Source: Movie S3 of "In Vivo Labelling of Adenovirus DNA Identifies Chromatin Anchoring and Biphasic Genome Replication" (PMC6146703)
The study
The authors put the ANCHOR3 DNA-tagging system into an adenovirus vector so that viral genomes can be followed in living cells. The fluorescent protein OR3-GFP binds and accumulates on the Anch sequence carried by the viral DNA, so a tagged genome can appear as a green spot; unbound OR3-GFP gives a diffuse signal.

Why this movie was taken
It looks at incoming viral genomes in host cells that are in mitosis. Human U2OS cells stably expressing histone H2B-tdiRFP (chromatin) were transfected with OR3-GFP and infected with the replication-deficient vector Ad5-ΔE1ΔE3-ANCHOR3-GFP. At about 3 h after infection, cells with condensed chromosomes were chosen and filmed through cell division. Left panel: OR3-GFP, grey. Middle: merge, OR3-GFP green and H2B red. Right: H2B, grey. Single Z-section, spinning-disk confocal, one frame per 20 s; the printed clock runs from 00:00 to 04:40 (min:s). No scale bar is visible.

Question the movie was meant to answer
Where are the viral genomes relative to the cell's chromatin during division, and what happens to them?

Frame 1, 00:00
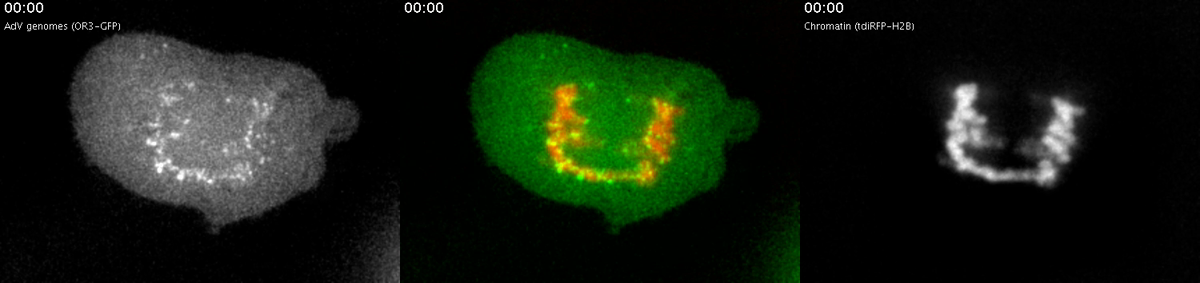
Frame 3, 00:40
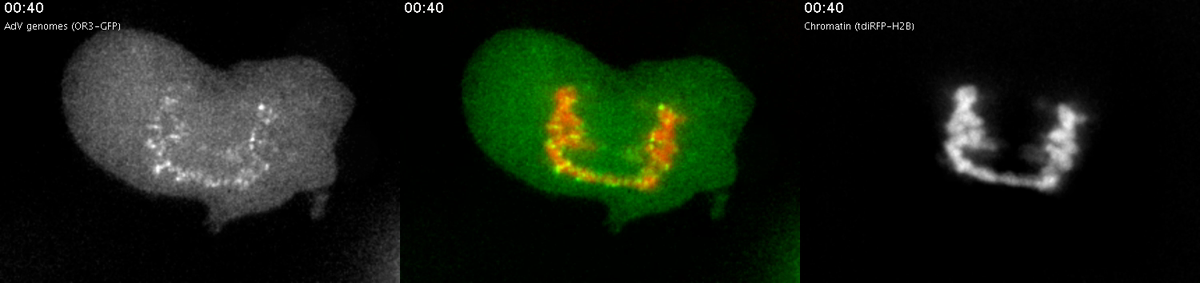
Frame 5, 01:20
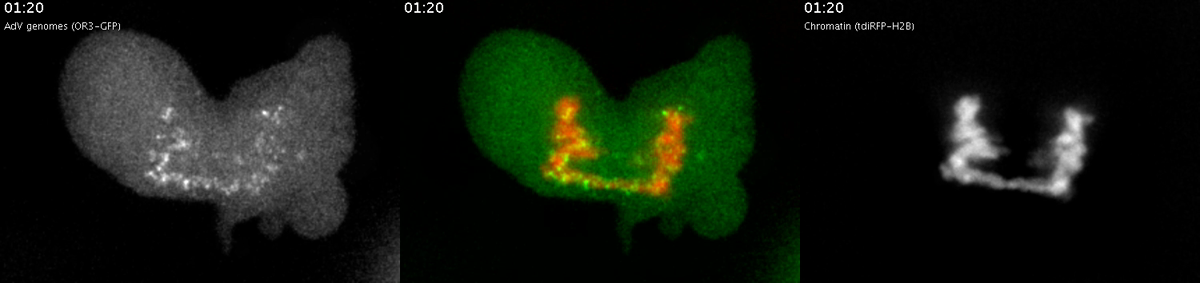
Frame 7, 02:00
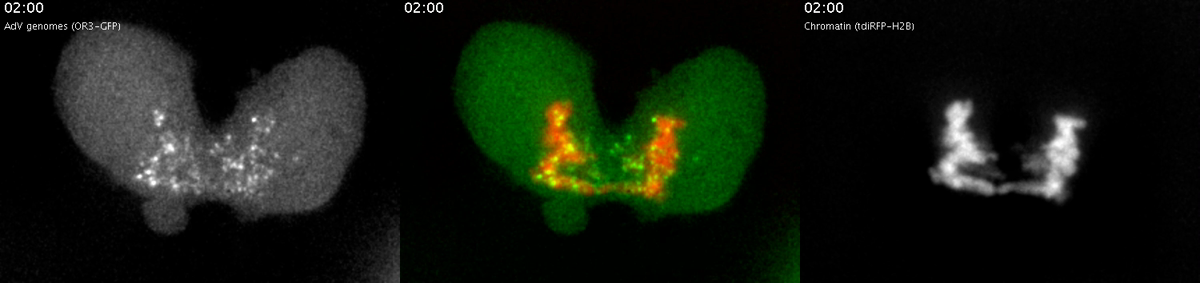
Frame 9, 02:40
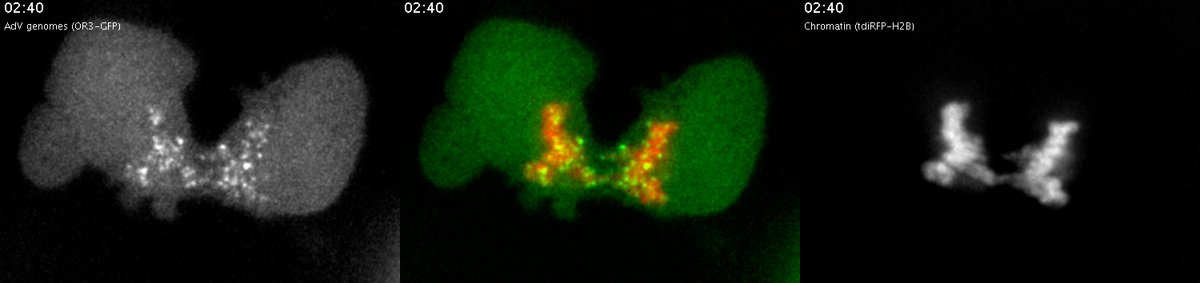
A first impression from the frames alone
Incoming viral genomes move with mitotic chromosomes through lurches, arm retraction and sliding, and are shared between both daughters. Frames: OR3-GFP spots outline the H2B masses and arm, follow the chromatin in the lurch at 01:00 and the return by 02:00, leave the midzone as the arms are gathered in, and end as one cluster per daughter. They do not enter the large bleb at 02:40, although diffuse OR3-GFP fills it. Known: without a nuclear envelope, unattached particles could mix into the cytoplasm. Inference: genomes are physically held on host chromosomes, so division could distribute them to both daughters without viral replication. The tether is unseen, and viral protein VII is only a candidate.

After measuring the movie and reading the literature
Adenovirus genomes ride host chromosomes into both daughters
In one filmed dividing cell, tagged adenovirus DNA spots lie mostly on the chromosomes, travel with each chromosome mass and end up on both sides, as the source paper already reports for this same movie.

Tests that are missing come first. There is one live dividing cell in one optical section. No inert tracer, mitotic cell without tagged DNA, protein VII perturbation, 3D tracking or follow-up into G1 is available, so a molecular tether is inferred.

When a cell divides its nuclear envelope breaks down, and DNA not held to a chromosome could be lost to the cytoplasm. The observation that viral spots stay with the chromosomes is confirmed. Over 15 frames, 458 of 565 spot detections lie on a strict chromatin mask that covers 16-21% of the cell, above chance in 15 of 15 frames. These are repeated sightings, not separate genomes. The other 107 are off the strict mask, many on faint chromatin. Both daughters carry spots in 15 of 15 frames, 13 and 14 at the end.

The spots also move with the chromatin. After removing any green signal predictable from H2B, 171 of 213 patch displacements agree within 2 pixels. At the lurch before 01:00 the left mass moves (9,6) pixels in both channels. But this is mostly movement of each mass as a whole. With that removed, local correlation falls to 0.09-0.29, only a small excess over patches shuffled within the same mass (80% against 63%). Locking of each genome to its own site is therefore weakly supported, and trapping among the arms remains possible.

Other limits: the empty bleb at 02:40 is uninformative, since about 0.4 spots would be expected. Summed intensity is uneven between daughters, and green fades late while H2B does not, so equal sharing is not established.

The spots depend on the tag in interphase: 0-1 strong spots per frame in the mock cell and the untagged-vector cell, 20-34 with tagged virus, one cell each. Fig 3A supports the association independently in two fixed cells stained for protein VII, although some protein VII spots lie off chromatin. Fig 3B adds two live images.

The finding is not new. The source abstract, Results and Discussion state it, Fig 3C shows this sequence, and the Discussion credits older proposals. Tethering is well known for other DNA viruses; in cytomegalovirus a tethering domain has been tested by deletion. Left as new are my counts and the co-displacement measurement, with its limit. A possible bias toward furrow-facing chromatin was significant in only 4 of 15 frames under one null and 1 of 15 under another. Interest for a discovery scan is low.

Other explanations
1. Passive trapping among chromosome arms: for, it also gives enrichment and whole-mass motion, and local co-motion is weak. Against, spots lie along a thin trailing arm bordered by open cytoplasm. Needs a same-size tracer, not available; about 0.25.
2. H2B bleed-through or OR3-GFP binding host chromatin: fine-texture correlation is 0.27-0.41, so some bleed-through is possible, but mass co-motion is unchanged after H2B is regressed out. Interphase cells without Anch have 0-1 strong spots against 20-34 with it. No mitotic cell without Anch is shown; about 0.04.
3. Whole-cell or stage movement: explains part of the 01:00 lurch, and cannot explain the enrichment; about 0.05 as the whole account of co-movement.
4. Focus change explaining midzone clearing: GFP dims over 40% from frame 13 to 15 while H2B does not, but the bridge is already empty at frame 12 and the final panel of Fig 3C shows bright spots in both masses. Affects counts, not location; about 0.05.

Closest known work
PMC6146703 (source, opened): same movie and conclusion. Left as new: only my counts and co-displacement measurement.
PMC7561393 (opened in passages): hCMV genomes on mitotic chromosomes by FISH, IE1 supporting; different virus, fixed spreads. It cites adenovirus tethering (Puvion-Dutilleul 1992; Schroer 1997) as of unclear relevance.
PMC7527735 (opened in passages): hCMV genome survival through mitosis needs the IE19 tethering domain; has the perturbation missing here.
PMC2660980 (opened in passages): review of tethering by episomal viruses.
PMC4557953 (word search in full text): tracking of incoming adenovirus genomes; no match for mitosis or cell division.
PMC192150 (Schroer 1997): not in the open collection, known by title only.

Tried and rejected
Site-by-site locking to chromatin: not established (0.09-0.29 after removing each mass's motion). Centre-of-mass co-movement: left 0.66/0.83 but right -0.08/0.75 (y/x), because spots are unevenly placed and enter and leave the section. Left/right equality from intensity: unstable and affected by focus. Bleb as independent evidence: about 0.4 spots expected. Furrow-facing bias: not robust. Shifted-pattern null: too few valid shifts after frame 12, so uniform draws were added for all frames; these ignore spot clustering. Searches for later adenovirus mitosis imaging returned the source paper and general tethering work.

